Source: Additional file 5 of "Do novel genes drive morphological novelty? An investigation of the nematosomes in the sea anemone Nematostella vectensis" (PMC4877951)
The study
The authors examine nematosomes, small free-floating masses of cells that circulate in the body cavity of the starlet sea anemone and contain many cnidocytes (stinging cells). They test what nematosomes do, which cell types they contain and which genes they express, compared with tentacles and mesenteries (internal tissues).

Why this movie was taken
It is a whole-animal comparison for an assay in which recently hatched brine shrimp (Artemia salina) are put in a dish with isolated nematosomes; another movie shows shrimp in 1/3X filtered seawater alone. Here a live adult polyp, whose tentacles carry cnidocytes, is filmed with A. salina. Single panel, ordinary colour on a dark background; no fluorescent marker, stain or genetic change is mentioned. The assay movies were made with a Canon digital camera on a Zeiss Discovery dissecting microscope, presumably this one too. No clock or scale bar is visible; frame interval, playback speed and scale are not stated.

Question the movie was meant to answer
How do the polyp, especially its tentacles, and the shrimp behave when they are together, and how quickly does any change occur?

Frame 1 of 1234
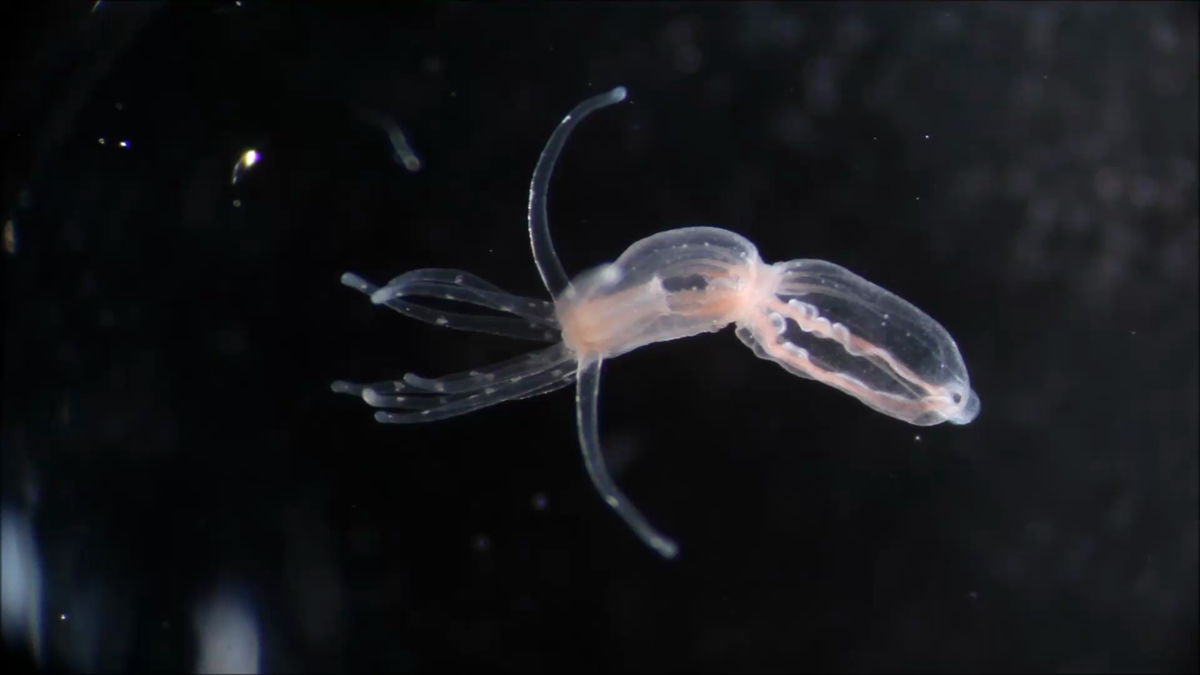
This adult *Nematostella* polyp is a muscular, water-filled tube, at rest and not yet handling prey: its tentacles are extended and slender, two arching to the sides, others reaching forward and one lying blurred over the front of the column, with no shrimp recognisable on them or at the mouth. The tentacles ring the mouth, which opens into the pharynx, probably the denser tissue just behind the crown. The mesenteries, the ruffled bands visible through the clear rear body wall, carry the retractor muscles, gonads and digestive, cnidocyte-bearing filaments. Fluid in the cavity acts as a hydrostatic skeleton, so circular muscle squeezing one region pushes fluid into others. The tight waist at mid-body, with swollen regions on both sides, fits such a contraction, probably a peristaltic wave. One frame cannot show whether it travels, and the sustained pinch that precedes transverse fission in this species (PMC10264993) could look similar.

Tentacle cnidocytes discharge when touch and prey chemicals coincide (PMC7250568), firing capsules that pierce, envenom or hold prey; muscle then shortens and bends the tentacle toward the mouth. The pale flecks along the tentacles cannot be identified as cnidocytes at this magnification, nor can nematosomes be singled out inside. The test is whether contact with swimming *Artemia* stops them, and how fast the tentacles and body column respond.

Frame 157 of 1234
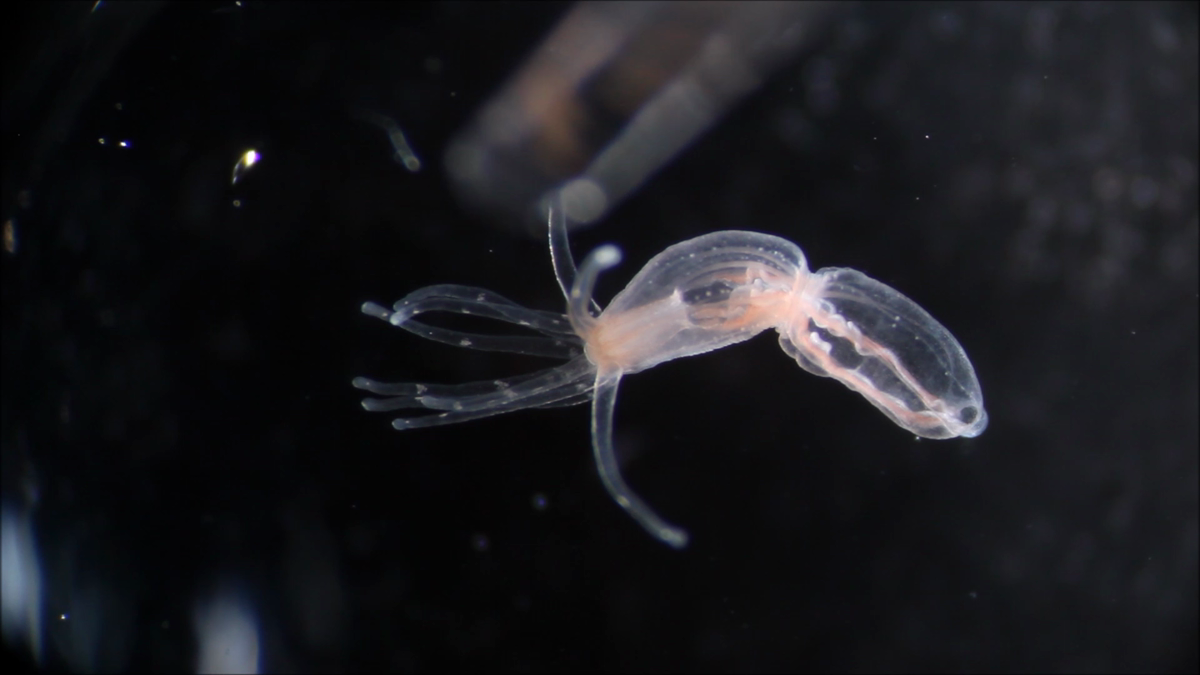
The polyp is still unfed, and its slow body-wall movement continues. The waist has crept toward the foot, shortening the swollen rear part by about a tenth and lengthening the column in front slightly, while the crown has drawn back a little. This supports the peristaltic wave suggested earlier: circular muscle probably contracts in successive rings, moving cavity fluid and stirring its contents. It also counts against fission, whose pinch forms at a set level along the body (PMC10264993). The mesenteries crowd together at the constriction, as expected where the cavity is squeezed.

The tentacle that first lay blurred over the column swung upright early on and then held its pose. The others stay long and relaxed, so this is probably spontaneous bending by tentacle muscle, without visible prey contact.

A pipette has only lately arrived above the crown, hiding one tentacle's tip. Its contents are probably concentrated *Artemia*, but no released shrimp are recognisable. Everything before this is therefore baseline behaviour, and no withdrawal from the pipette is evident yet.

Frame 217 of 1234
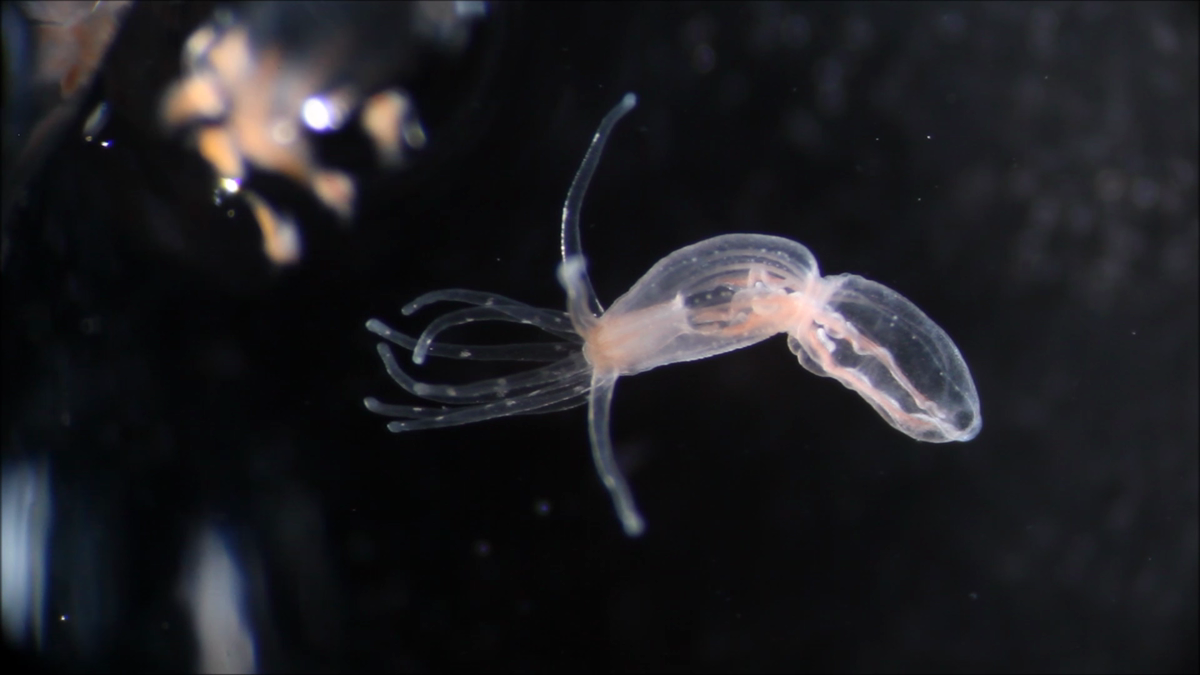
The polyp keeps its crown open as the food arrives, and its tentacles shift pose without any visible capture. A jolt blurs the animal briefly at about frames 193 to 199, as the pipette dips in; reflections on the water shift while the dish floor stays put, so the water moved. Afterwards one forward tentacle hooks downward, the short upright one has swung forward, and the side tentacle opposite hangs straighter. Such abrupt, simultaneous shifts are therefore probably partly passive. One forward tentacle, however, was already bending slightly before the jolt and curls further by frame 217, so muscle on one side of it is probably contracting.

The pipette releases clumps beyond the tentacle tips from about frame 214, supporting the guess that it holds *Artemia*; newly hatched nauplii are typically orange with yolk. They are still out of focus and apart from the tentacles, so cnidocyte firing is not yet tested. Dissolved prey cues could be priming the tentacles, but this cannot be separated from water movement. The column stays extended and its waist keeps creeping footward at about its earlier pace, so the disturbance triggered no defensive retraction.

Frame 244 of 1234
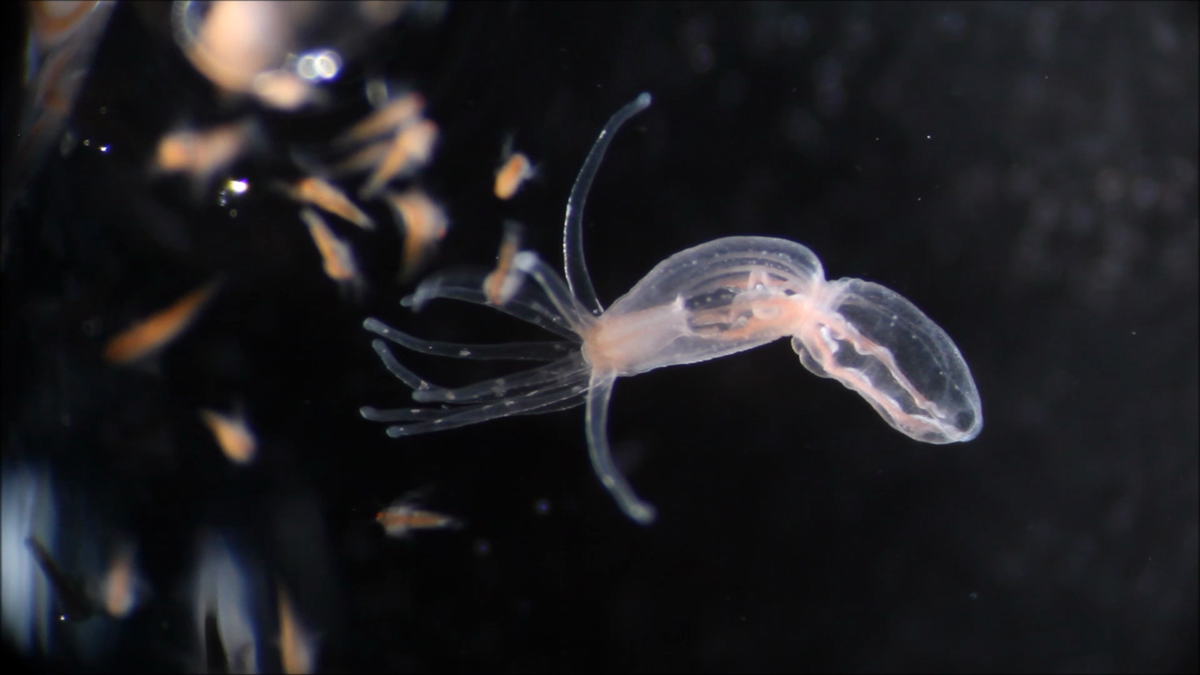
The polyp has now met its prey, and this interval may hold its first capture. The *Artemia* spread out of the pipette as separate swimmers, confirming the earlier guess. One crosses the forward tentacles around frames 226 to 231 and emerges beyond them, so overlap alone does not mean capture; it may have passed at a different depth or touched without being held.

The short tentacle gives a stronger hint. A shrimp nears its tip by frame 239, and by frame 244 the tentacle is stretched forward with its tip against a shrimp. Discharged cnidocytes probably tether the animal, whose swimming could drag the tentacle along, though active reaching or water flow remain possible. At the same time the hooked tentacle lifts and loses its curl, which fits a neighbouring response or another contact.

The column and waist barely change, so any response is still local to the tentacles. No shrimp is yet clearly immobilised or carried to the mouth.

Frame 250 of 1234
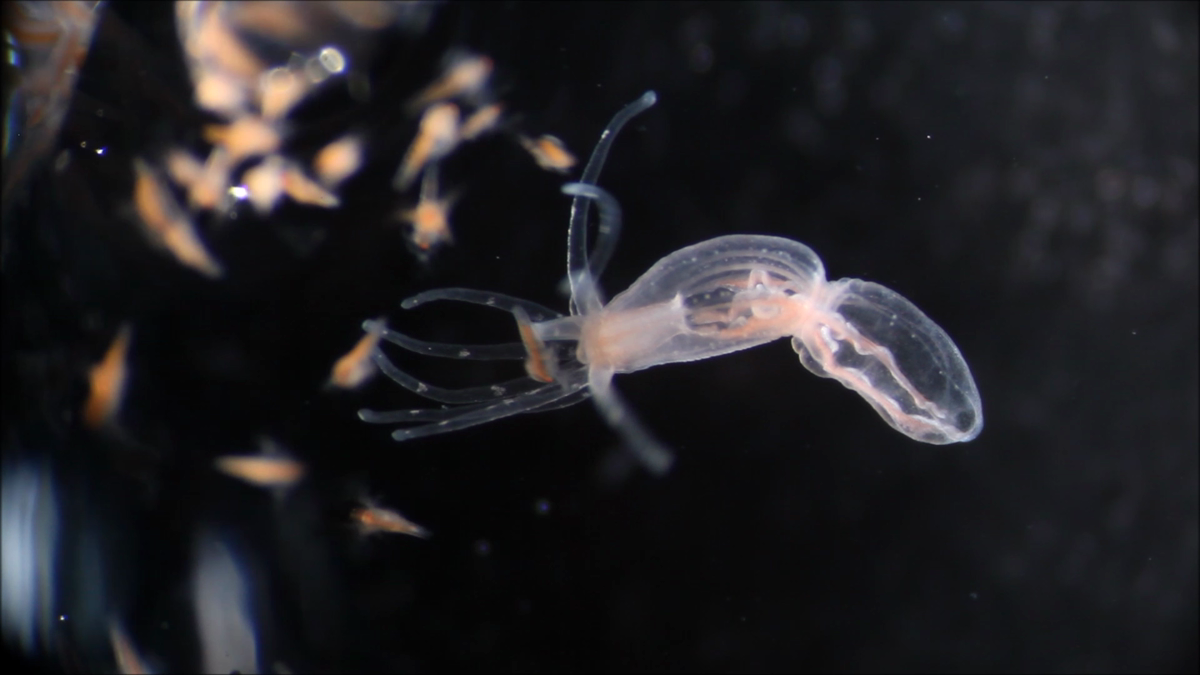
The polyp is probably making its first capture: the shrimp that met the short tentacle at frame 244 is drawn inward by frame 246 and lies across the tentacle bases, close to the mouth, at frame 250. This strengthens the tethering interpretation, since a free swimmer would be unlikely to stop there. Discharged cnidocyte threads probably hold it while the tentacle's longitudinal muscle shortens and bends, though the crossing tentacles hide the attachment. Meanwhile another tentacle, probably the formerly hooked one carrying on its lift, whips upward and ends hooked beside the upright side tentacle. It carries no visible prey, so it may be contracting in response to its neighbour's catch or to a contact too brief to see. The opposite side tentacle swings out of focus only afterwards, so the response may be spreading around the crown.

A second shrimp reaches two forward tentacle tips by frame 246, then pivots but stays against them, which suggests another tether. Neither shrimp is shown to be paralysed or swallowed. The column and waist stay almost still, so tentacles, not body retraction, are doing the work.

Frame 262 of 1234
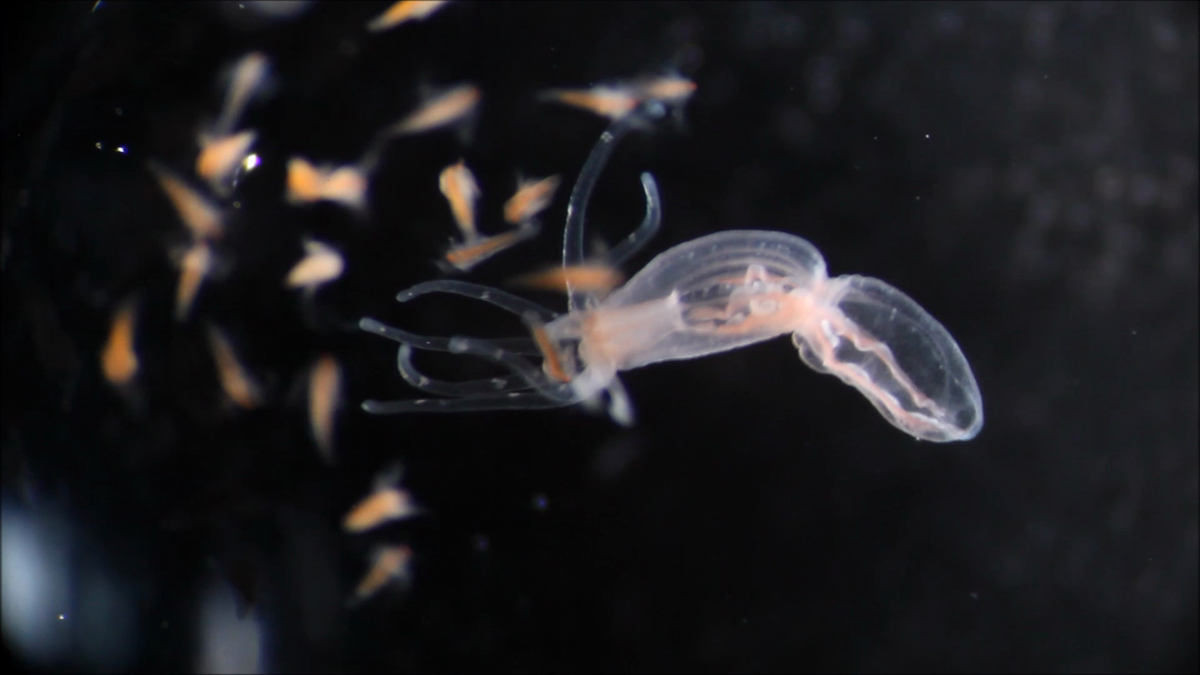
The polyp keeps its first shrimp but loses the second, so contact does not guarantee capture. The first stays across the tentacle bases through frame 262, barely shifting while free *Artemia* move around it, which fits cnidocyte threads holding it and perhaps venom subduing it. The second still trails from one forward tip at frame 252 but is clear by frame 256. The earlier tether was therefore brief at best, perhaps from too few discharged cnidocytes. The tentacle it left curls into a lasting hook, probably through one-sided contraction of its longitudinal muscle.

The response now spans several tentacles. The opposite side tentacle folds against the column, then crumples at the crown by frame 258, and a neighbouring forward tentacle flexes back toward the held shrimp. Prey chemicals or nerve-net signalling could recruit them, though unseen contacts are possible. By frame 262 shrimp overlap the upright tentacle's tip, a possible new contact. The column and waist stay still, and no swallowing is visible.

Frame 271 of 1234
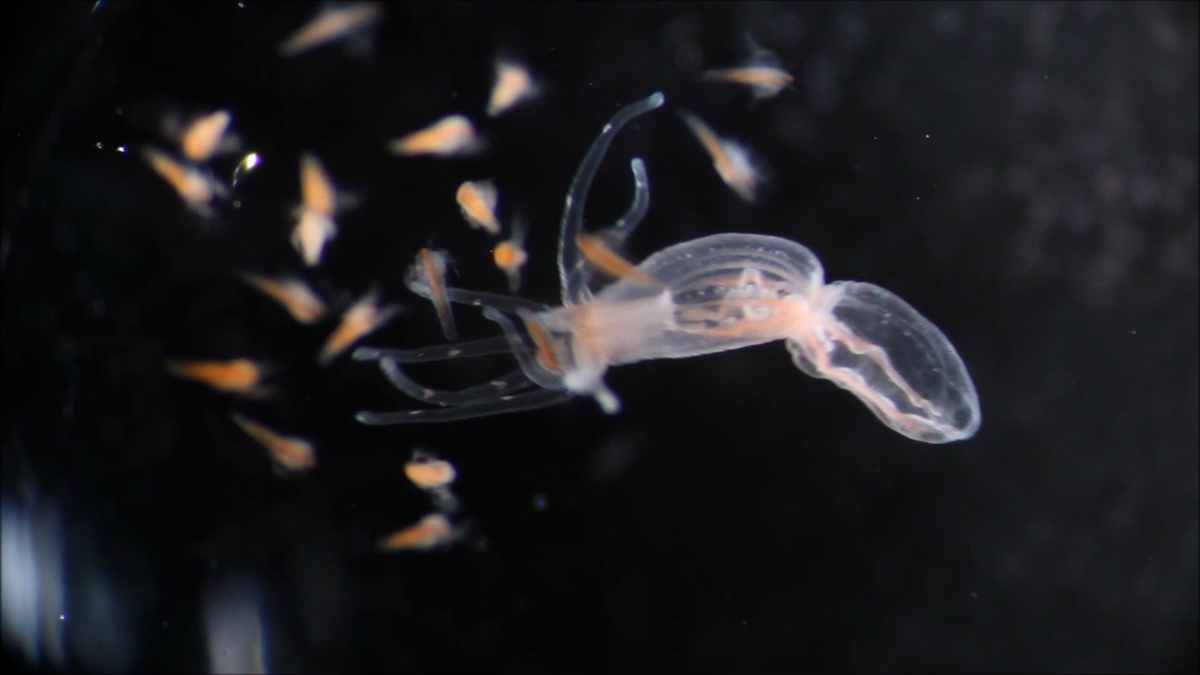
The polyp probably makes a second capture while holding its first. A shrimp reaches the upper forward tentacle between frames 265 and 267, then stays across its tip through frame 271, with almost no displacement while nearby *Artemia* keep travelling. Shrimp and tentacle are sharp together, so they probably lie at the same depth. Cnidocyte threads may already anchor it, but four frames cannot separate lasting tethering from another brief hold, and paralysis is not shown.

The upright tentacle gains nothing: the shrimp overlapping its tip move off by frame 271, so that possible contact did not become a capture. Another shrimp passes over the crown and onto the column without visible arrest.

At the mouth, the recruited neighbour draws its tip farther back toward the first shrimp, probably as longitudinal muscle shortens it. The crumpled side tentacle stays contracted. The first shrimp remains outside, and column and waist are unchanged, so capture is outpacing ingestion.

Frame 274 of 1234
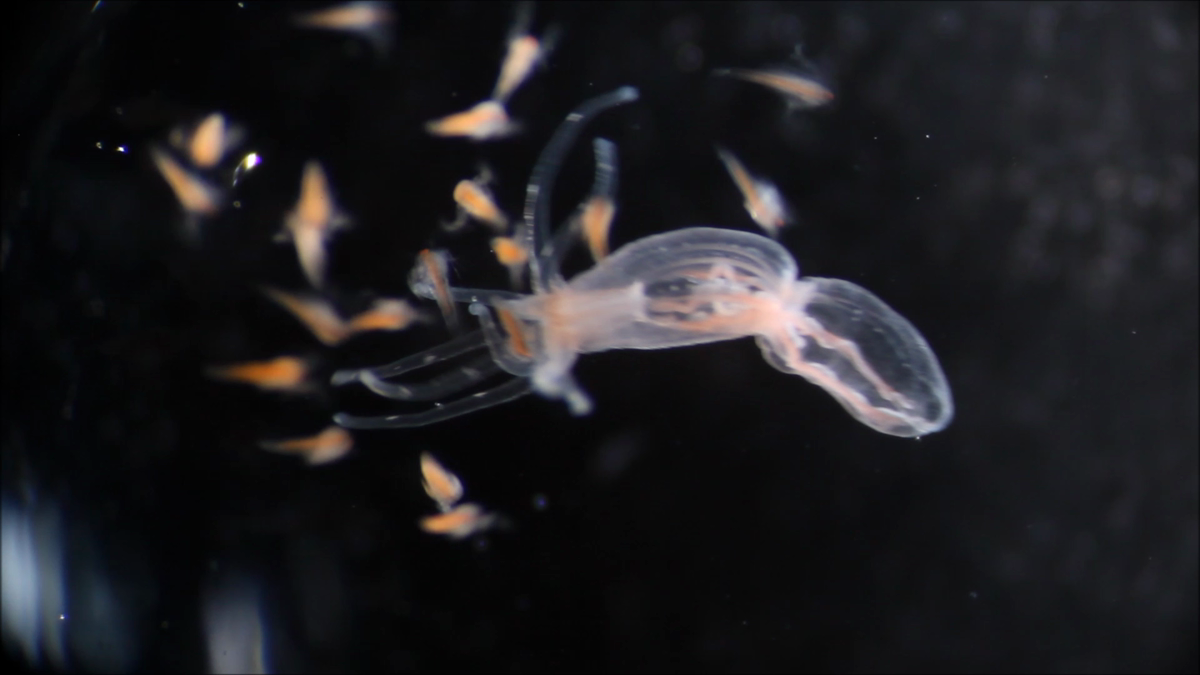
The polyp now appears to hold both shrimp, and a whole-body shift tests this. By frame 273 the animal slides abruptly crown-first, foot included, with little change in column or waist. Background specks stay put, so the polyp itself moves; it is evidently not firmly anchored. The near-rigid slide looks more like a passive push or pull than peristalsis, though its cause is not visible.

The first shrimp travels with the crown while most free *Artemia* drift the opposite way, strong support for cnidocyte attachment. The second keeps its place with its tentacle tip, whereas other forward tips advance with the body. That tentacle therefore shortens from its base, through active muscle contraction or compression as the body approaches.

The tentacle hooked beside the upright one straightens as the shrimp from over the column turns alongside it. A new tether pulling on it is possible, but passive displacement could do the same. Neither held shrimp is being swallowed yet.

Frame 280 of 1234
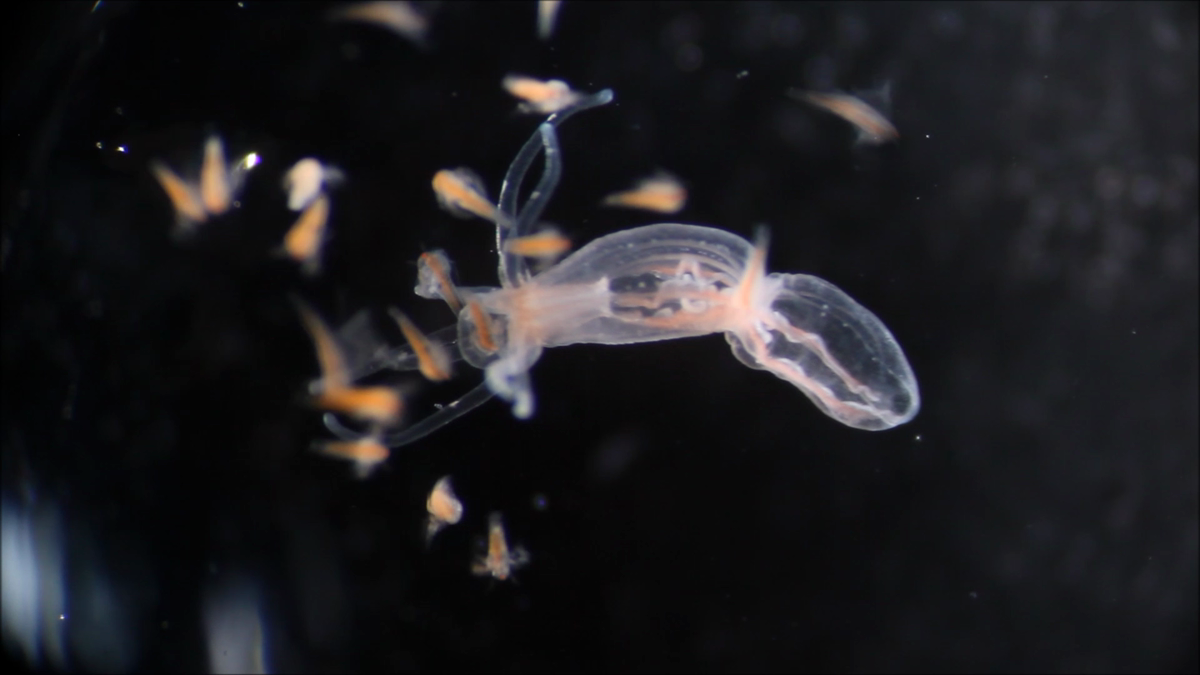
The polyp is now wrapping its first catch: the recruited neighbouring tentacle closes from an open hook into a loop around the shrimp by frame 276 and keeps it there. Longitudinal muscle on the loop's inner side probably shortens more than the outer side, bringing fresh cnidocytes against the prey. The shrimp still travels with the crown.

The whole animal keeps sliding crown-first, with column and waist nearly unchanged. The second shrimp stays put with its tentacle tip, so that tentacle shortens further and the gap to the mouth narrows. This strengthens the case for attachment, but much of the approach is the body moving toward the prey, not the prey being pulled in.

The shrimp beside the straightened tentacle moves away, so the earlier suggestion of a tether there loses support. Among the forward tentacles, one blurs by frame 279 as shrimp overlap its outer part, from a rapid swing or prey tugging; capture is unproven. Neither held shrimp has entered the mouth.

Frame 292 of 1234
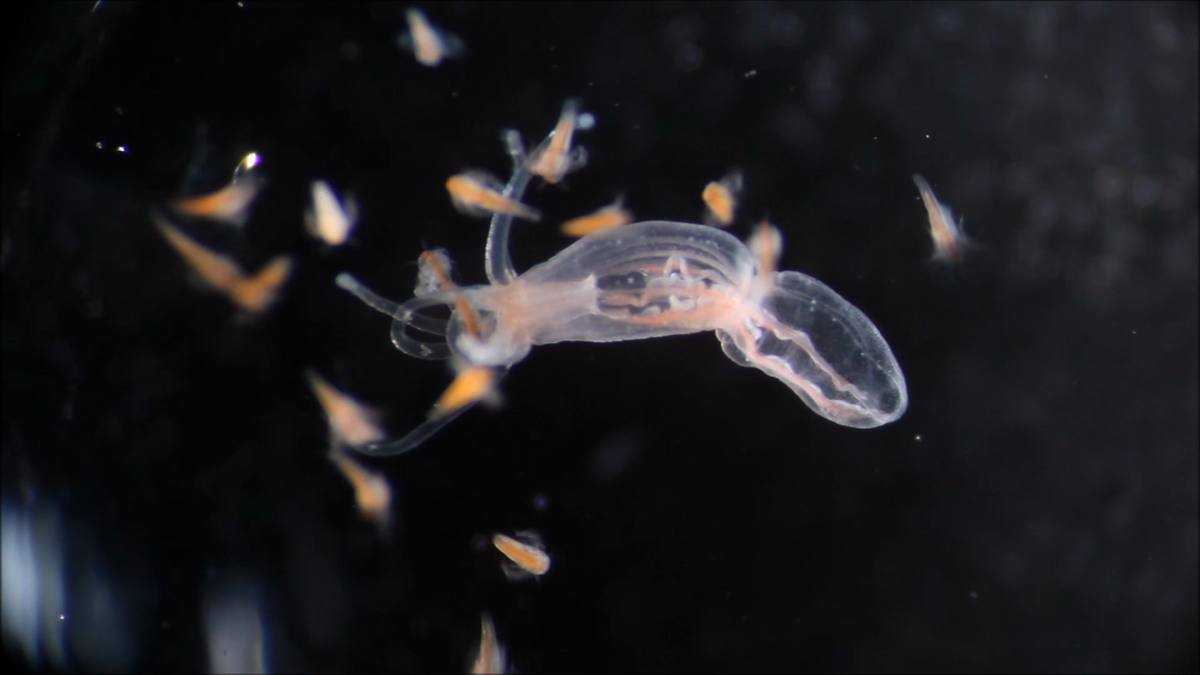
The polyp is bringing its two catches together at the mouth and adding another tentacle to the bundle. The crown still creeps forward with the column hardly altered, so the second shrimp, nearly stationary, now has its tail end against the looped first one. The crumpled side tentacle, still hanging outside at frame 286, folds up over the inner end of the first shrimp by frame 292. Its longitudinal muscle is probably contracting, which would press more cnidocytes and mucus onto the prey. Nothing has been visibly swallowed.

A third hold may have begun beside the upright tentacle, where a shrimp pivots at one tip throughout the interval and stays with it as the tip draws slightly inward, as if thrashing on a tether. The lower forward tentacle also keeps two shrimp at its bent tip, and a third, out of focus, moves in along it to the lower crown by frame 289; blur leaves attachment unproven.

The forward tentacle that had blurred comes clear without prey, so its contact was not a capture. A coil without visible prey forms near its base. Brine shrimp extract alone makes *Nematostella* contract its tentacles (PMC7250568), so dissolved cues or nerve-net signals could recruit it.

